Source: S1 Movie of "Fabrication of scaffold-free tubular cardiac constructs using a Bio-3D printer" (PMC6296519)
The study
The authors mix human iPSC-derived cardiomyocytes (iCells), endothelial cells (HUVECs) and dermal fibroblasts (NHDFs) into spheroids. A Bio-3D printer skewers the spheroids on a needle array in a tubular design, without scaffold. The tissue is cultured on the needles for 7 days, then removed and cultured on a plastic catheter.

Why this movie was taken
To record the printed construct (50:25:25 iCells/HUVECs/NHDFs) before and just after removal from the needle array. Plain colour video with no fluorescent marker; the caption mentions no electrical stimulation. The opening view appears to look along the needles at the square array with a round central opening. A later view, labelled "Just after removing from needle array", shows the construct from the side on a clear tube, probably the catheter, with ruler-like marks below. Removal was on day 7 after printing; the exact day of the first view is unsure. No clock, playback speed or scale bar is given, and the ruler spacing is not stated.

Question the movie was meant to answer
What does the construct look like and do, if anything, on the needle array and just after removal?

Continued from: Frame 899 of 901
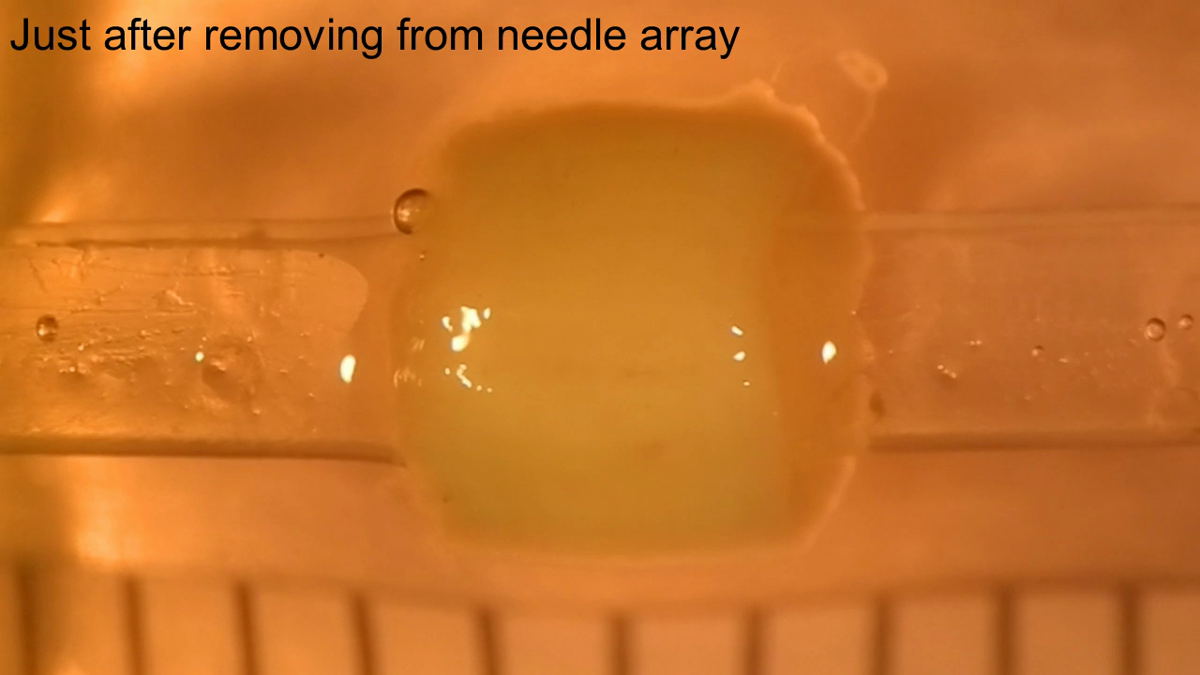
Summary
The construct is a muscular tube without scaffold: cardiomyocytes generate force, while fibroblasts and secreted matrix probably bind the fused spheroids and HUVECs may form networks, none of which can be told apart here. By frame 1 the wall is largely continuous around a round opening. On the needles it contracts 11 times between frames 15 and 449, without a pause, each beat starting about 42 frames after the last. The wall is at rest for most of each cycle, and the opening narrows by less than half a percent, so the cardiomyocytes beat without pacing against an almost isometric restraint.

A cut precedes frame 451, where the freed tissue holds together as a thick sleeve on the probable catheter. It beats 12 times by frame 899, starting 35 to 41 frames apart (mean about 38), with both ends moving nearly together and no visible tearing or net compaction. Gap junctions probably coordinate the wall, but mechanical pulling could contribute. If both clips play at the speed of the companion film, the rates are about 43 and 48 beats per minute.

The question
The movie largely answers this. Appearance is clear: a largely fused wall with a round opening on the needles (frame 1), and a self-supporting, nearly continuous sleeve after removal (frame 451). Spontaneous contraction is very likely in both settings. On the needles, the wall's reflections stretch and recover while its rim is drawn inward (rest at frames 1 and 343, contraction at 235, 277 and 319). Afterwards, reflections scatter and recover while the catheter stays still (rest at frames 451 and 679, contraction at 471 and 507). Motion is read mainly from reflections, but in the companion film similar flashes follow 2 Hz stimuli one for one, and closely similar tubes beat when removed from the needles (PMC8811174). Force and conduction remain untested. The faster, less even beat after removal cannot be assigned to removal itself, since temperature, handling and the time between clips are unknown.

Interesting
1. The opening is round although the needle grid is square. Tension in fibroblasts and cardiomyocytes may have pulled its inner margin taut. Confidence is moderate, since the printed layout or a liquid film could round it. Imaging from printing onward, with and without blebbistatin, would test this.

2. On the needles, reflections along one side begin to move about two frames before the other sides in all 11 beats. A pacemaking region may lie there; confidence is low, because a glossier surface would reveal movement earlier. Calcium or voltage imaging of the same wall, with tracked surface beads, would separate activation order from optical sensitivity.

3. After removal, the sleeve's side shows only faint lengthwise lines and no open holes. The needles ran lengthwise in the wall, so their tracks may simply lie inside or open at the ends. In vascular tubes made this way, holes are present just after removal and closed after further culture (PMC4556622). Confidence is low about closure here; serial cross-sections immediately and days after removal, with matrix staining, would show when the tracks close.

